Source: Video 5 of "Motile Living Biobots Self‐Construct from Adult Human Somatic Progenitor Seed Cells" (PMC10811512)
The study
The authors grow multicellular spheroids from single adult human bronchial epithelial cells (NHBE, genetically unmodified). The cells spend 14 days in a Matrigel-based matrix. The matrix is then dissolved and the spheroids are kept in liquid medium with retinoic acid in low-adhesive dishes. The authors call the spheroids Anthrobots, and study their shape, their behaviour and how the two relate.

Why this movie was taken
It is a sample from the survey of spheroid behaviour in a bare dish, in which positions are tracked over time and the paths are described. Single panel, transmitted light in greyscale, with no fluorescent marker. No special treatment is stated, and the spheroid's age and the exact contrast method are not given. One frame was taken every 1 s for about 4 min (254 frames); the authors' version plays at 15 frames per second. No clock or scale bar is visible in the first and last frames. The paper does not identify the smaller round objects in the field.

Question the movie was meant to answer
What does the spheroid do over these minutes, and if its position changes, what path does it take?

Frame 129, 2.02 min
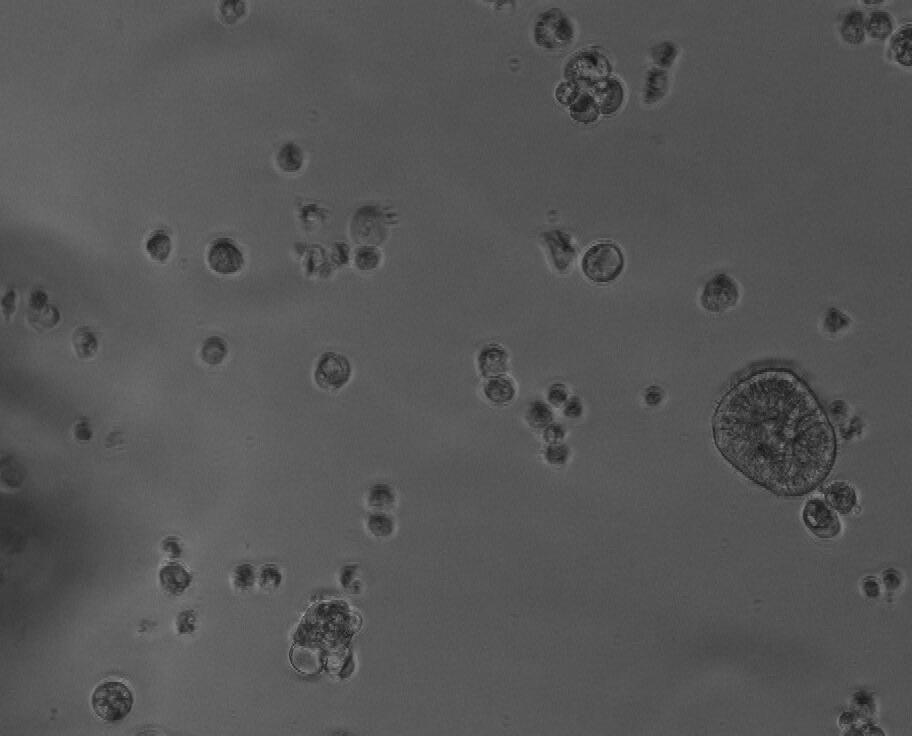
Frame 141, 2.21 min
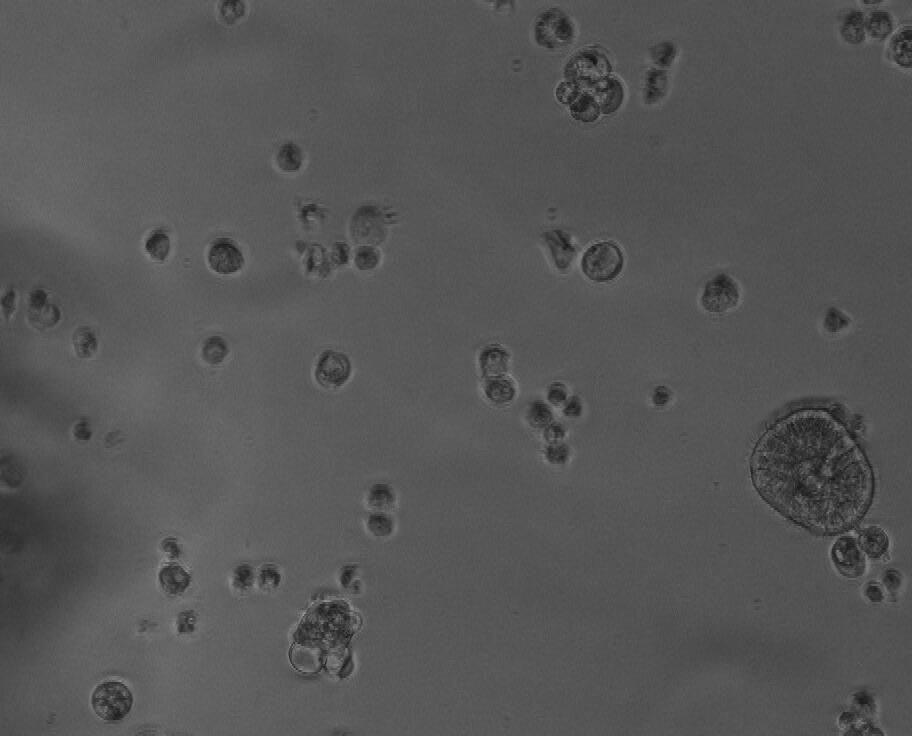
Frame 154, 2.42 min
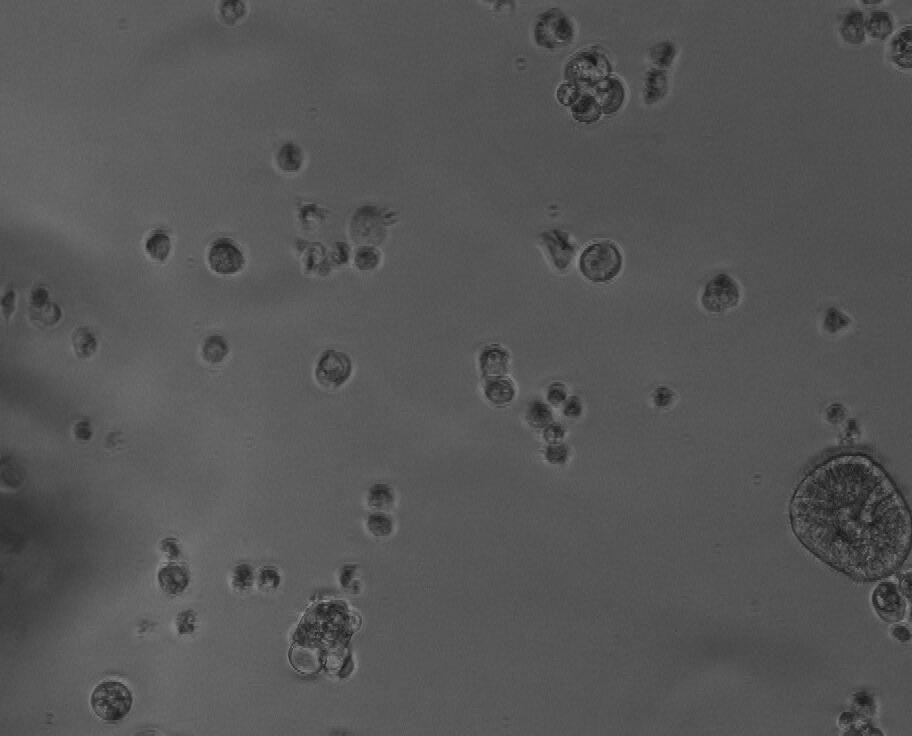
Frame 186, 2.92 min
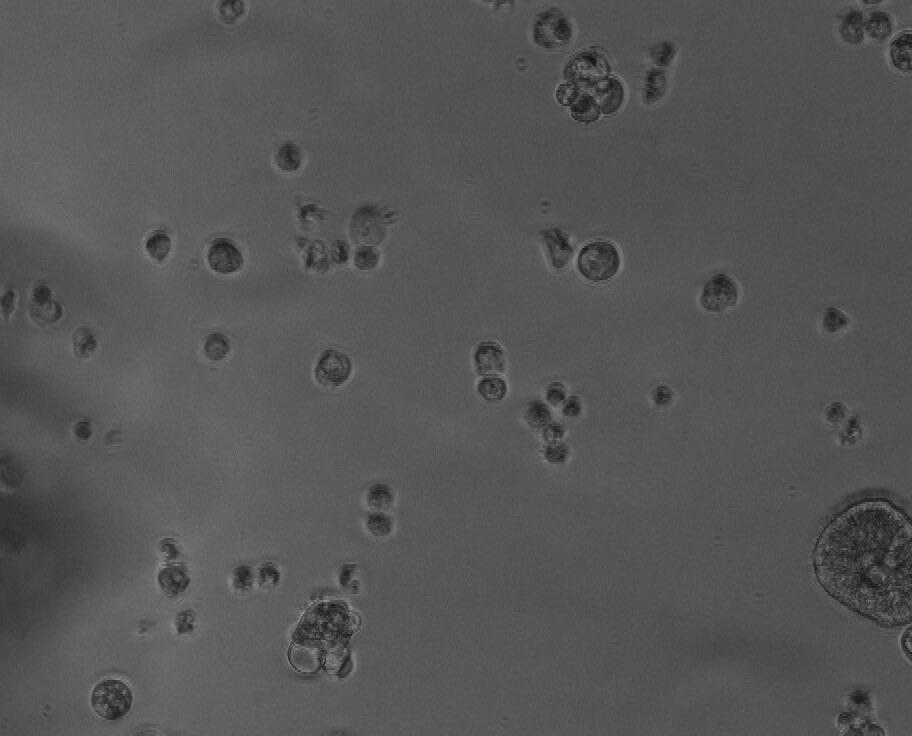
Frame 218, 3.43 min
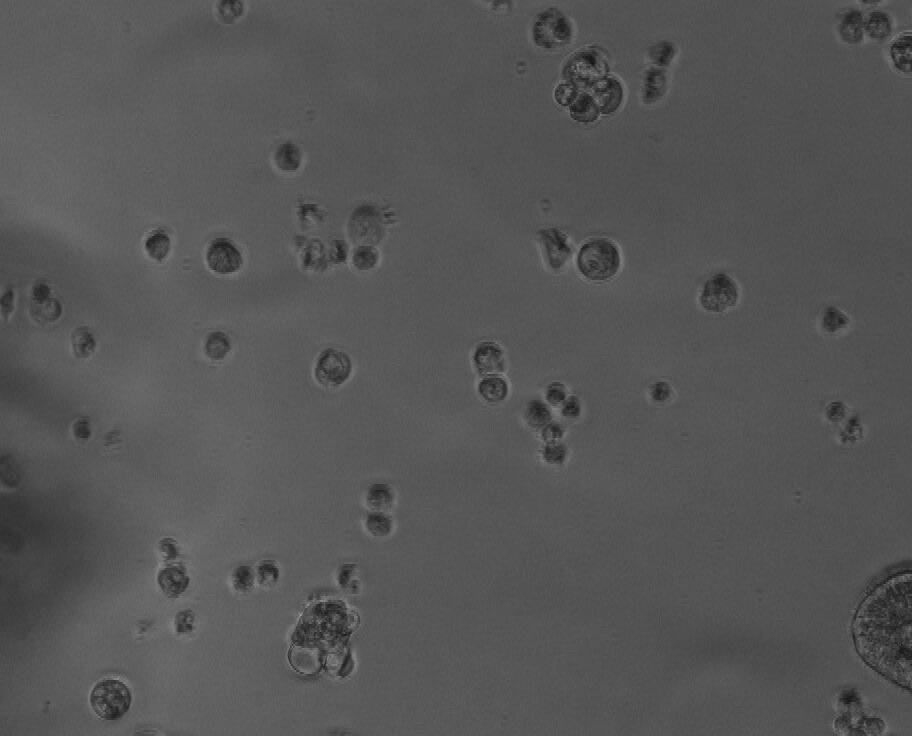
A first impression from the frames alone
The Anthrobot stalls while its surroundings still move. Frames and notes: the spheroid nearly stops around 2.0 min and stalls at about 2.7-2.9 min. During the first stop it pivots and a small body off the flattened flank drifts toward it. During the second it turns about 8 degrees and a tiny speck keeps creeping toward the halted body. Knowledge: without inertia, flow dies almost at once if cilia stop. Inference: cilia probably keep pumping while something holds the body (dish friction, a mucus tether or a blocked load), so the swimmer briefly acts as a stationary pump. Stalling could then be a mechanical state rather than ciliary arrest, which would matter for reading speed as a measure of ciliary activity.

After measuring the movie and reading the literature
Stalled Anthrobot: a few neighbours keep drifting inward
A human airway-cell spheroid that swims with cilia nearly stopped four times in four minutes, and its body kept flickering in all four stops and one clean loose cell drifted inward in each of the two short stops, so its cilia probably kept beating, but what held it and how strongly it pumped are untested.

Anthrobots are pushed by cilia, so a stop is easily read as cilia slowing. The reader proposed instead that this spheroid is held while its cilia go on pumping. The decisive tests, high-speed ciliary imaging with tracer beads and an arrested control, cannot be run on these files; the cause of the stops is untested.

The stops are real. The spheroid cruises at about 4-7 px/frame and nearly halts four times: frames 70-73, 125-128, 168-177 and about 209-222, one more than the reader saw in this span of the movie. Distant cells stay put and no frames repeat. It pivots 9 degrees across the 125-128 stop. In the long stop it barely turns; its 8-degree turn comes as it restarts.

The surroundings keep moving in only two of four stops, and then only a few objects. Across 125-128, one of four tracked neighbours approached, at 1.20 px/frame before, 0.61 across the stop and 0.81 after. In 70-73, three of about eleven neighbours went inward, one outward and seven stayed; only one of the three is clear of the body and its load, at a steady 0.38. In the two later stops nothing exceeds chance. The reader's speck moves 0.14 px/frame inward, against about 0.2 expected from jitter, having moved 2.67 in the wake just before. Nothing was blown backward, as a held thruster should do.

Flicker is the more consistent sign. The registered body interior varies by 4.8-5.2 grey levels in all four stops and 5.1-5.5 in three moving windows, about 6% less in stops; settled clusters give 2.5-3.1. A low-gradient check agrees (5.2 against 1.8) but was not registered. One frame per second cannot give beat frequency, and compression may add flicker. I infer that many cilia in this spheroid beat throughout (about 75%). Contact with pushed cells is visible in the short stops, but also during fast runs, and weaker or rebalanced drive fits nearly as well. Full-strength stationary pumping is unlikely to be all of it (about 15%).

One isolated bot in Video 4 paused about 30 s while others moved, so stops are not peculiar to this file; flow cannot be tested there.

The paper already sets stalling bots aside, mentions skidding in place and non-displacing movers, and plots path shape rather than speed over time. The nearest opened paper counts ciliary movement regardless of displacement; gel-held CiliaBots rotate in place. What remains new is small: spontaneous, reversible stalls in one spheroid with persisting ciliary signs.

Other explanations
1. Reduced, regional or rebalanced ciliary drive (body turns instead of translating). For: cell drift halves, speck A slows, no flow in the long stall, flicker slightly lower. Against: flicker nearly unchanged, though beat direction could change without altering it. About 40%.
2. Complete ciliary arrest. For: no significant drift in 2 of 4 stalls. Against: flicker in all four, pivot, inward drift in two. About 10%, mainly because no arrest control exists for the flicker.
3. Mucus or cell-strand tether pulling the cell, not flow. For: only a few objects move. Against: no strand visible; the cell slows as its distance grows from 121 to 237 px (1.20, 0.61, 0.81, 0.28, 0.13), unlike a simple elastic link. About 25% for that cell.
4. Stage drift or frozen frames: excluded.
5. Brownian motion for the tiny speck in the long stall: about 75%.
6. Flow dragged by the pivot: should be mainly tangential; the cell moves mainly radially (0.61 against 0.21). Unlikely alone.

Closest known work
Nearest opened: PMC12376695 (Anthrobot life cycle, passages): counts 'any cilia-induced movement, regardless of the amount displaced', so ciliary activity without displacement is already recognised. Left as new: spontaneous, reversible near-stops within one run, with ciliary signs and a little nearby drift.
PMC10811512 (source, passages and figures): stalling and skidding mentioned; nothing measured in a stall.
PMC12467051 (AggreBots, passages): beat 7.1-7.7 Hz; gel-embedded CiliaBots rotate in place with activity linked to beat frequency. Same: held body, beating cilia. Differs: deliberate embedding.
Not opened, abstracts only: PMC7017328 (Stentor ciliary flows), PMC5531833 (Platynereis coordinated ciliary arrests), PMC5364668 (airway spheroids for ciliary analysis).

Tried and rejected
Texture segmentation for body position (merged with neighbours), replaced by registration. Halo box above the body as ciliary signal (1.7-1.9 in stalls, 1.9-2.3 in clean moving windows, 1.5 background; contaminated by debris elsewhere). Tiny specks as tracers in the long stall: within chance. Single-sample pauses in Videos 3 and 4: too coarse, circling bots mimic pauses. Tracking confidence drops to 0.64-0.67 near frames 8-15, outside the windows used. Near-object list for the second stall was cut off in a check, so only the four objects of a check are counted there.

